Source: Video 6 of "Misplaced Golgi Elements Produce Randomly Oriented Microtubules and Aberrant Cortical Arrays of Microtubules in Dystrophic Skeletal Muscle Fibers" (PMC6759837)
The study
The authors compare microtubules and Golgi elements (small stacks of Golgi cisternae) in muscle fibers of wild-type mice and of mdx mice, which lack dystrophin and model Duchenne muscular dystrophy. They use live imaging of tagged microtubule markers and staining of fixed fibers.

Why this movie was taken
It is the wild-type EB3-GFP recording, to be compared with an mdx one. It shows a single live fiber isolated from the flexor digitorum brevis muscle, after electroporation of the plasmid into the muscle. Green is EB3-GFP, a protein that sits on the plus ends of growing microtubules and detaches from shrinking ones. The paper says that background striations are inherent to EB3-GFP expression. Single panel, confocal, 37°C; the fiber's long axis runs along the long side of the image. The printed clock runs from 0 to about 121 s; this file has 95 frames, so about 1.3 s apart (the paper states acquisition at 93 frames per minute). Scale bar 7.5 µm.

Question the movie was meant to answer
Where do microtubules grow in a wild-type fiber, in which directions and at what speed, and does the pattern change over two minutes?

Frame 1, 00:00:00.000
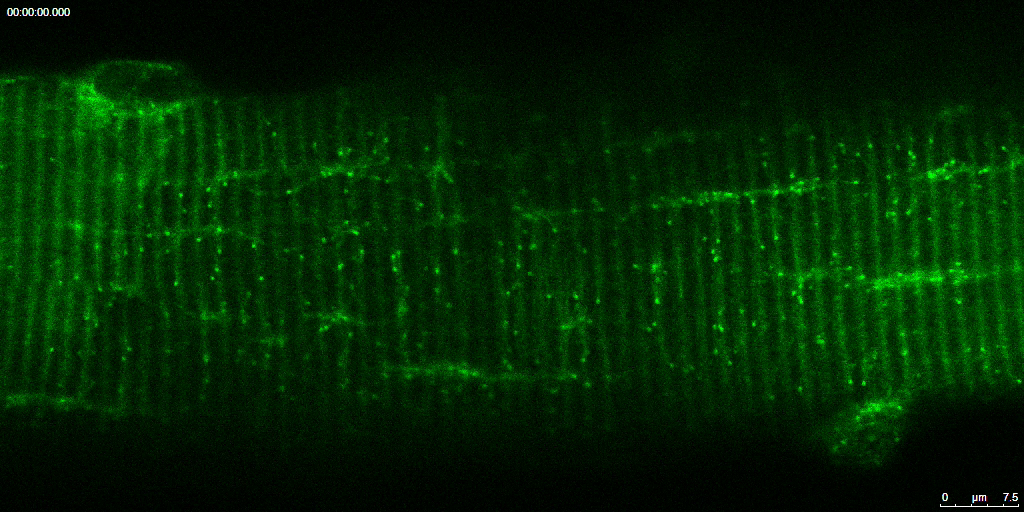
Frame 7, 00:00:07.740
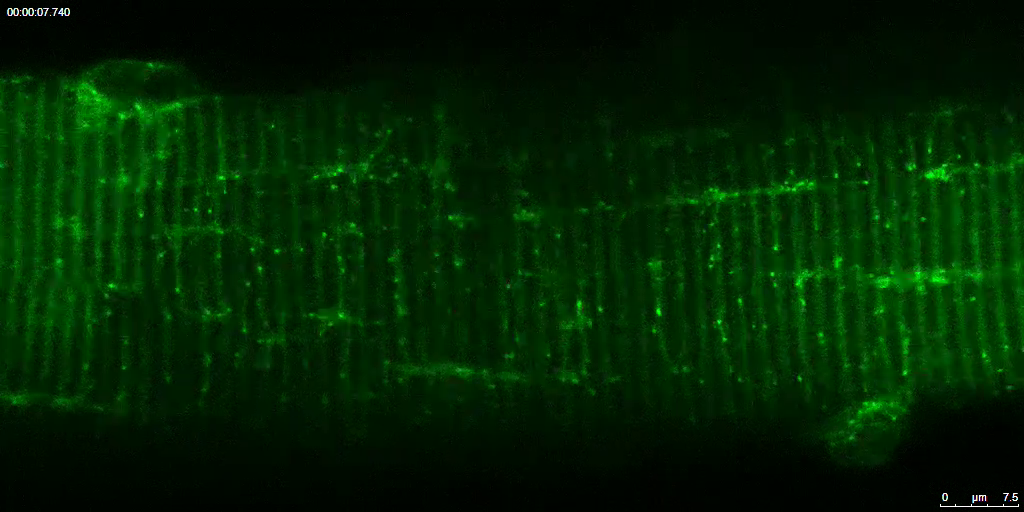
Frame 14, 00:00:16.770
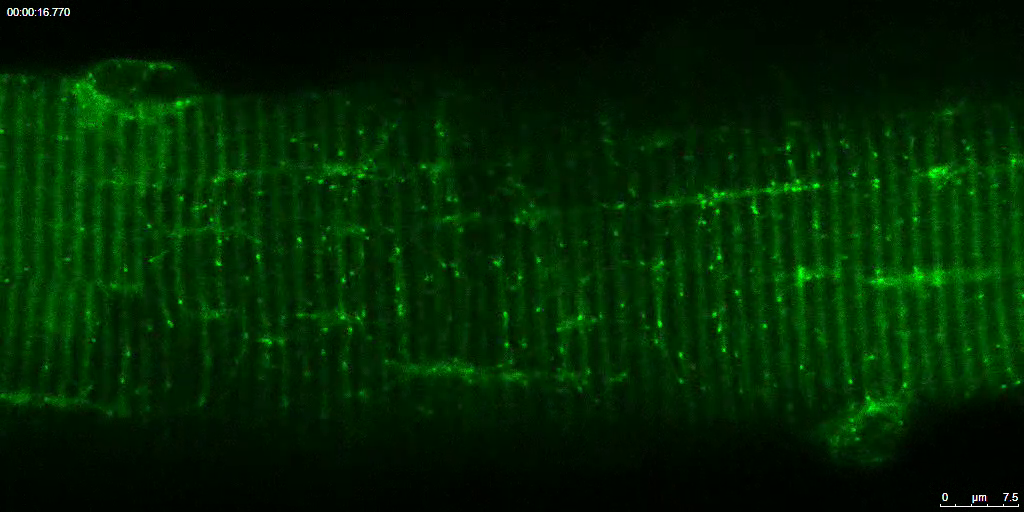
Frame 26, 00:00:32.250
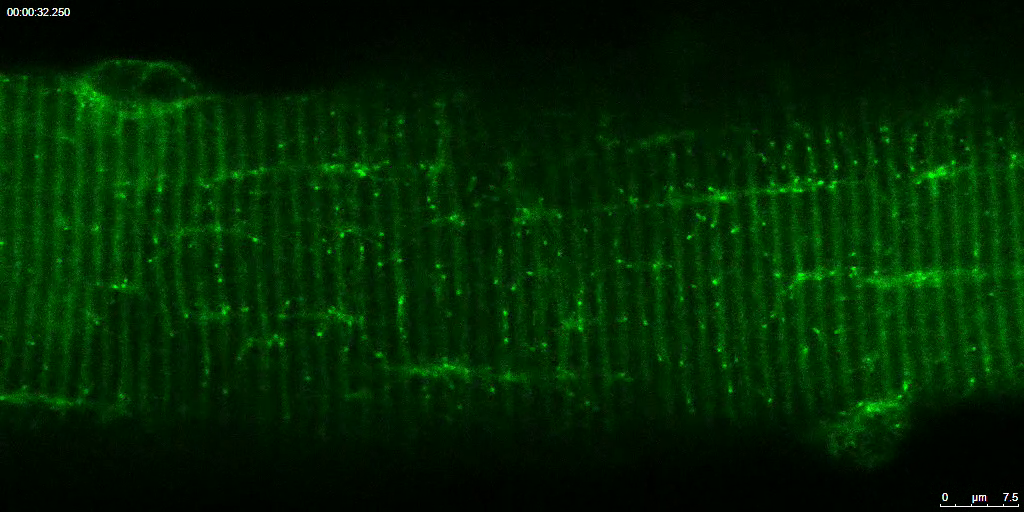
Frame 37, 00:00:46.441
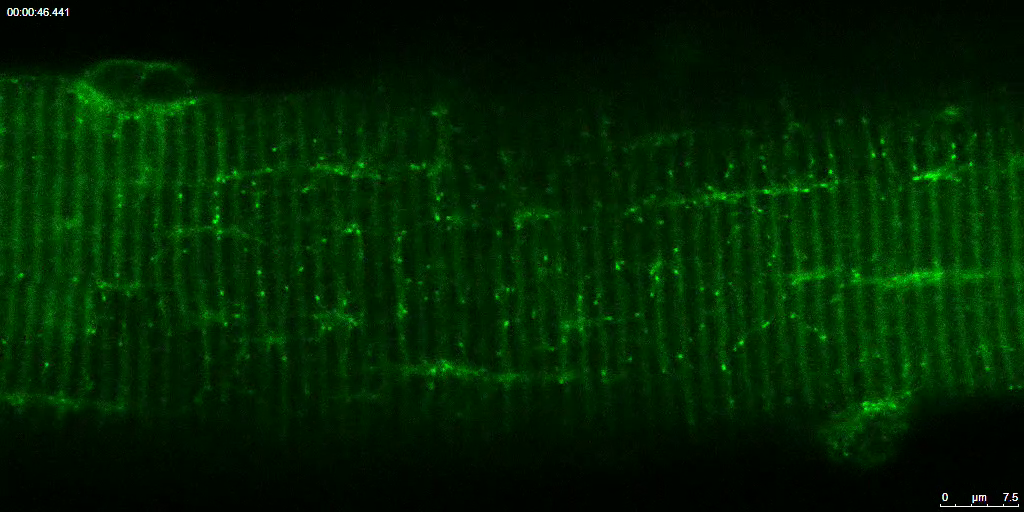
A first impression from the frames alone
Individual transverse tracks keep one polarity and are reused after going quiet. Some bands carry up to a dozen runs while neighbors carry none, and in 19 of 27 repeatedly used stretches every run goes the same way. One row in the upper-nucleus half is dense at about 25–40 s, thins, and forms again near 102 s, although that row carries tips of both directions. This is separate from the global bias, because a track could have a memory of position or polarity in either direction. Inference: stable microtubules may template later growth, a shortened microtubule may be rescued and regrow, or one nucleation site may feed each stretch.

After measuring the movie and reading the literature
Muscle microtubule tracks keep one growth direction
In one live mouse muscle fiber, microtubules that grow one after another along the same narrow line went the same way in 166 of 179 pairs, while lines about one sarcomere away agreed only about as often as the fiber's overall bias predicts (153 of 250).

What could not be tested comes first. This fiber carries no tubulin or Golgi marker, and there is one fiber per genotype, so the cause of the behavior is inferred.

Growing microtubule tips cross this wild-type fiber along narrow lines. The first reader thought that each line keeps one direction and is used again after going quiet. That central claim holds here.

Of 438 transverse runs 71% go down the image, so some single-direction lines are expected by chance. I therefore ran the reader's own refutation test. Runs on the same line at different times go the same way in 166 of 179 pairs. Shuffling with the global bias kept gives 59%, and shuffling within local tiles 63%. About one sarcomere away the count is 153 of 250; for the same 133 runs it is 93% on their own line and 59% next door. After a quiet interval the next run repeats the direction in 83 of 87 cases, including 10 of 10 after more than 40 s. A tracking-free index and the kymographs agree.

Several measurements limit this. Fifteen of 51 busy stretches carry both directions. Lines 7-18 px apart agree slightly more than the shuffle, so a weak regional component remains. The contrast is smaller for the longest runs (20 of 25 against 20 of 30). Bands are only mildly uneven in use, and the row said to thin and re-form near 102 s was not found.

Why would a line remember direction? In 25 stretches two tips run the same way at once, so one regrowing microtubule is not enough there; it may be enough elsewhere. Runs start nearer bright static spots than they end, yet starts within a stretch spread over about a micrometer. A small parallel bundle fed mostly from one side fits best, at about 55%. Tracks persist in tubulin movies of other wild-type fibers.

An mdx fiber gives 81% against 52% shuffled, mostly on longitudinal tracks; it does not settle transverse lines.

The source paper already shows one tubulin line with repeated growth from one side, and Fig 2F shows reuse in this movie. But its model draws opposite arrows within a costamere, an EB3 kymograph shows both directions, and it gives no per-line count. Local one-polarity bundles are known in dendrites. Oddoux 2013 could not be read. I score this a real, counted new case of a known kind.

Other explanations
1. Global or regional bias alone. Test: bias-preserving shuffle 59%, tile shuffle 63%, matched neighbors 59% vs 93%. A small regional part remains (7-18 px, 67-68%). As sole cause 2%.

2. Tracking artefact (a comet split or counted twice). Fragments were merged; pairs must overlap in space and pass the same point >3 s apart; 90% at >10 s; stable across four settings; tracking-free index agrees. Weaker for long runs (20 of 25). 3%.

3. One microtubule per line that shrinks, is rescued and regrows. For: 109 of 161 successors are sequential, median gap 13 s, retreat 1.7 um, implied shrinkage 0.13 um/s, within a factor of two of the paper's 14.5 um/min (0.24 um/s), leaving time to pause. Against: tips in flight together in 25 stretches; gap and retreat nearly uncorrelated (r=0.12). As main cause 25%.

4. One fixed nucleation point per stretch, no template. For: starts near bright spots. Against: spread of starts. 12%.

5. A costamere groove guides the lane. Could set position; no known polarity (inference). Memory also seen in an mdx fiber, mainly longitudinal, so not a clean test for transverse lanes. 3% for polarity.

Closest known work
Nearest opened: PMC6759837 (the source). Same - reused lines and one tubulin kymograph with repeated same-direction growth. Left as new - the count over all lines in the EB3 movie, the tests against bias and neighbors, survival through quiet gaps, and the mdx comparison.

PMC5746200 (passages opened): dendritic microtubules sorted into local bundles of one polarity in a mixed array. Same - local polarity sorting; differs - neurons, extracted cytoskeleton, no repeated growth over time.

PMC9633452 (passages opened): heart-muscle plus-ends grow iteratively between Z-disks with pauses and rescues there. Same - striated muscle, repeated runs on a track; differs - no test of direction memory in the passages read.

Oddoux et al. 2013, cited for bidirectional growth along pre-existing microtubules in muscle: not readable (an id recalled from memory, PMC3812964, was not in the open collection; title search did not return it). It may already show this.

PMC12718633, PMC6050278 (search summaries only): mixed-polarity neuron arrays.

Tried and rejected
A first merge script gave no output, rewritten. The row dense at 25-40 s and again near 102 s was searched by 20-px columns, 40-px rows and 15-px longitudinal rows; none clearly fits. A dozen runs per stretch not reproduced (max 9). Sharp used-versus-empty bands not supported by band counts. A tight common origin per stretch not found. Rescue alone tested with concurrent tips and gap-retreat correlation: not sufficient in 25 stretches, not excluded elsewhere. My own first wording, that neighbors are 'at chance', was narrowed: they sit at 61-64%, and 7-18 px at 67-68%. mdx transverse lines alone are too few (9 pairs).

